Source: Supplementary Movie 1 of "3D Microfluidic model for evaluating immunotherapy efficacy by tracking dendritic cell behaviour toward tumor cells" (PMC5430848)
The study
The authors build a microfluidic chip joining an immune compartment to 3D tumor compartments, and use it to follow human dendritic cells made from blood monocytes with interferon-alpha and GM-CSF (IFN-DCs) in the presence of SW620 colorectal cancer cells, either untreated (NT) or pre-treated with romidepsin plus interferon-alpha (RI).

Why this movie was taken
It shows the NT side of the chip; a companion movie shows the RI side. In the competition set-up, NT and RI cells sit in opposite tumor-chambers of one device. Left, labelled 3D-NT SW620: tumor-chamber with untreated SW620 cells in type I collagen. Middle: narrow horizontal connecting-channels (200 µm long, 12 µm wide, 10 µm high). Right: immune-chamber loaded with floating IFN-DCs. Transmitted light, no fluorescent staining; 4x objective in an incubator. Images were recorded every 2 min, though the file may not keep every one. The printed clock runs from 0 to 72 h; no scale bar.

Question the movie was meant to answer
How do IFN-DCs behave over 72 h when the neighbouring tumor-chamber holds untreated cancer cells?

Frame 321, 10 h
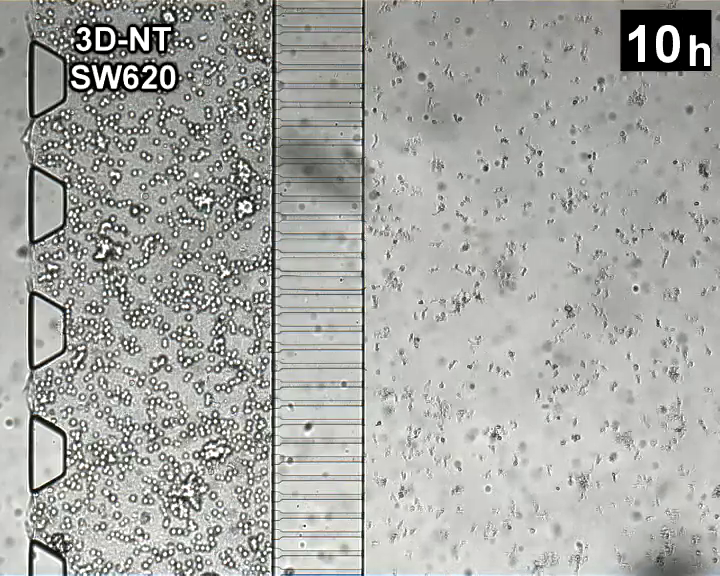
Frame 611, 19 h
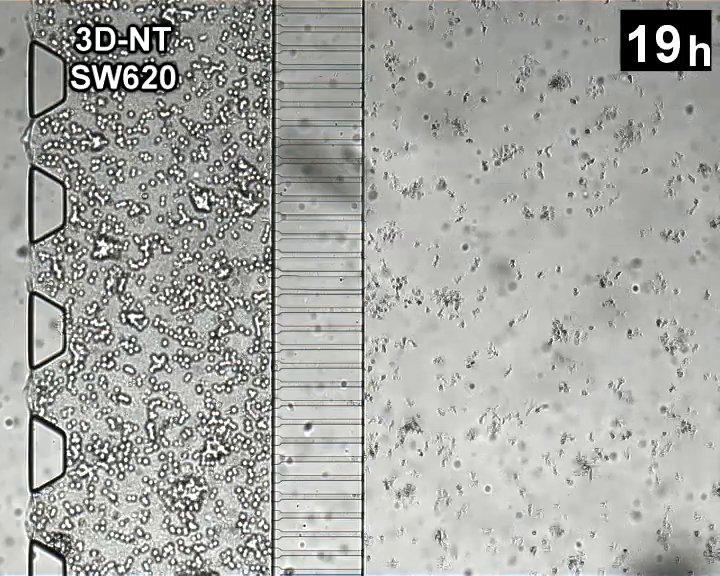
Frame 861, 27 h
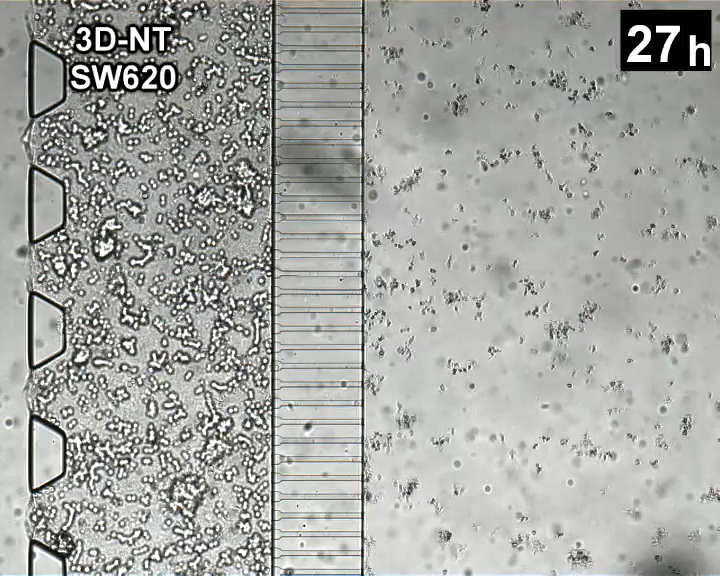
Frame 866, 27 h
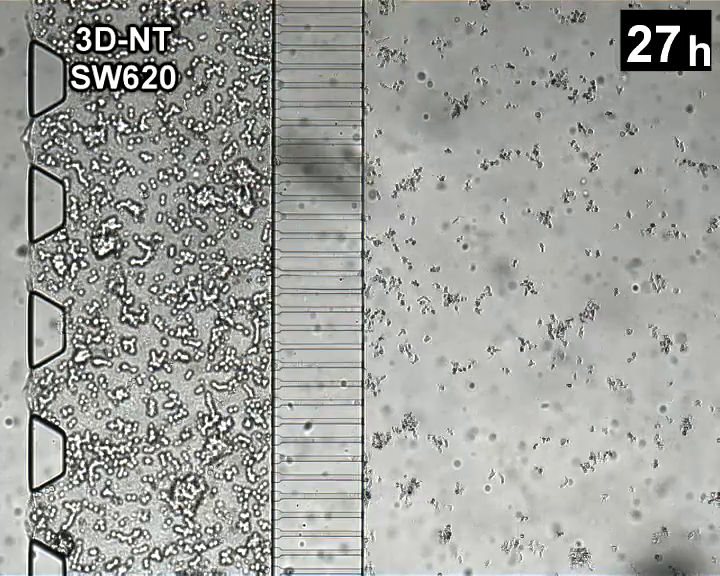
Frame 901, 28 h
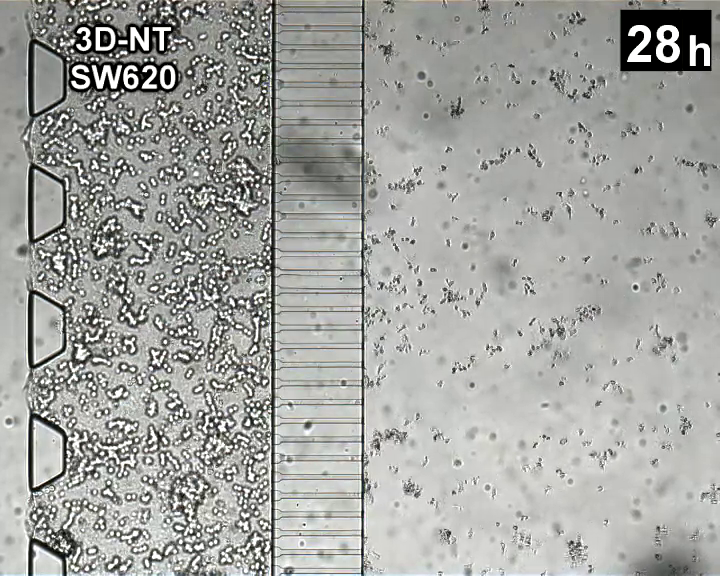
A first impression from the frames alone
IFN-DC crossing fades while IFN-DCs keep accumulating at the wall. Seen: at least fifteen IFN-DCs traverse before 10 h, fewer do so to 27 h, only a handful between 28 and 39 h, one just after 50 h, and none completely after that. Over the same period, relative occupancy of the wall strip rises from below that of the deep chamber to about three times it. More candidates near the mouths therefore yield fewer crossings. Inference: gathering and entry are separately controlled. Possible causes are a flattening gradient, depletion of an early migratory subset, firmer adhesion between cells, desensitisation, or an early crossing burst helped by weak residual flow. An endpoint count at the wall would give the opposite impression of recruitment over time from a count of passages. The wall ratio is relative, and focus changed at 54 h, so part of the late rise may be optical.

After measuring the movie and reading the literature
Immune cells linger at channels, stop entering
Beside untreated cancer cells, 76 of 77 counted dendritic-cell passages through the narrow channels happened in the first 39 hours, while cells stayed crowded at the entrance and most of them stopped moving; the paper already plots the fading passage and the slowing.

First, the limits: one untreated-side field, no labels, no measured gradient, viability or flow. Causes below are inferred.

The observation holds. In space-time plots of 31 channels, 77 dendritic cells passed toward the untreated tumour: 42 in 2.3-10 h, 17 in 10-19 h, 13 in 19-27 h, 4 in 27-39 h, one at about 50 h and none after 54 h; two faint candidates were left out. Meanwhile cells gather at the wall. Occupancy of the first 23 µm rises from 0.21 to 0.54 by 19-27 h, then stays about level until a refocus at 54 h; the later ratio rise is mostly loss of deep cells. Passages per wall area fall over 100-fold, or over 40-fold with the faint candidates.

Cells also stall. The share of untreated-side patches moving at least 4.5 µm in 7.5 min drops from about 0.6 to 0.12 at the wall and 0.07 deep in the chamber by 45-53 h, and overlays show stationary cells. I first took this as the main, side-specific cause. The control spoke against that: on the treated side patch motion falls to similar levels (0.14 and 0.08), yet its channels stay busy to about 71 h. At 56-63 h untreated-side wall patches move more than treated-side ones (0.24 against 0.09), with no passages. Stalling alone therefore does not explain the loss. Debris and jitter make this comparison rough, and another measure does show slower decline on the treated side.

The best account combines declining motility with weak pull from untreated cells. That leaves part of the first reader's inference, that gathering and entry can separate, standing but unproven. Blocked mouths are not supported: at 19-27 h used channels had more cells at the mouth than random ones, and many nearly empty mouths went unused later. Flow is unlikely given staggered transits, reversals and static culture. The method sees late transits in the companion movie, so blindness is unlikely.

The paper already shows the core: falling passages in Fig. 5a, manual counts of about 54, 9 and 4 in Supplementary Fig. 4b, tracks shrinking to stubs in Supplementary Fig. 4a, and late slowing in Fig. 5c. In Supplementary Table 2 crossings per path fall on the untreated side but not the treated side, matching my control. What is left is the untreated-side wall band and entry per wall area, a modest addition that needs fresh cells loaded late and a measured gradient.

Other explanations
1. Motility loss alone: about 20%. For: large chamber-wide fall; paper's NT paths 271/137/92 against crossings 28/12/5 fall largely together. Against: points a-d above.
2. Entry switched off within cells, separate from both motility and attraction (first reader's strong reading): about 10%. For: NT wall cells still move at 56-71 h without entering. Against: RI traffic shows entry is possible for cells of the same set-up; needs fresh-cell loading, not done.
3. Mouths plugged by stationary cells: under 10%. For: occupied mouths 0.34 to 0.69 before the refocus. Against: in 19-27 h used channels had more cells at the mouth than random channels (0.69 v 0.50, n=13, permutation p=0.01); earlier bins show no relation (n=34 and 17); about 107 nearly empty channel-hours after 39 h gave at most a few passages, against 96 such channel-hours at 2.3-10 h.
4. Early departure of a migratory subset: possible contributor, about 15%. 77 cells left; unlabelled cells cannot settle it. Remaining cells visibly stall.
5. Flattening gradient or competition from the RI chamber: possible part of the committed explanation; not separable from weak NT pull here.
6. Residual flow: under 5%. Transits are staggered over 50 h, with reversals and dwelling; Methods state static conditions. No tracer test.
7. Codec or focus hiding late passages: under 5%. The same plotting method shows Movie 2 transits after 54 h.

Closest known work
Nearest opened: PMC5430848 (source). Same: NT passage fade, shrinking tracks, late slowing, RI contrast. Left over: the NT wall band, passages per wall area, the no-plugging test.
PMC3575476 (passages opened): human GM-CSF/IL-4 DCs do not survive beyond 48 h in cytokine-free medium. A possible reason for stalling; different DC type, no migration, and viability was not tested here.
PMC10015900 (passages opened): mature DC migration chip with migrating and non-migrating cells and gradients held at least 24 h; 12 h assays, no tumour cells.
PMC6783514 and PMC10110959: seen in searches only, not opened.

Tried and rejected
My first reading, that motility loss is the main cause and is side-specific, was weakened by the RI control. Component tracking broke up faint tracks; the line detector gave false hits near 2 and 27 h, and its late hits were not visible tracks, so the count is by hand. Image correlation is diluted by static debris. Plugging was tested and not supported. No exact RI transit count was made because cells dwell and shuttle there; a check mixes dwelling and transit. Not run: tracer flow, dextran gradient, viability, labelled nuclei, fresh-cell loading. A check was an unavailable paper.

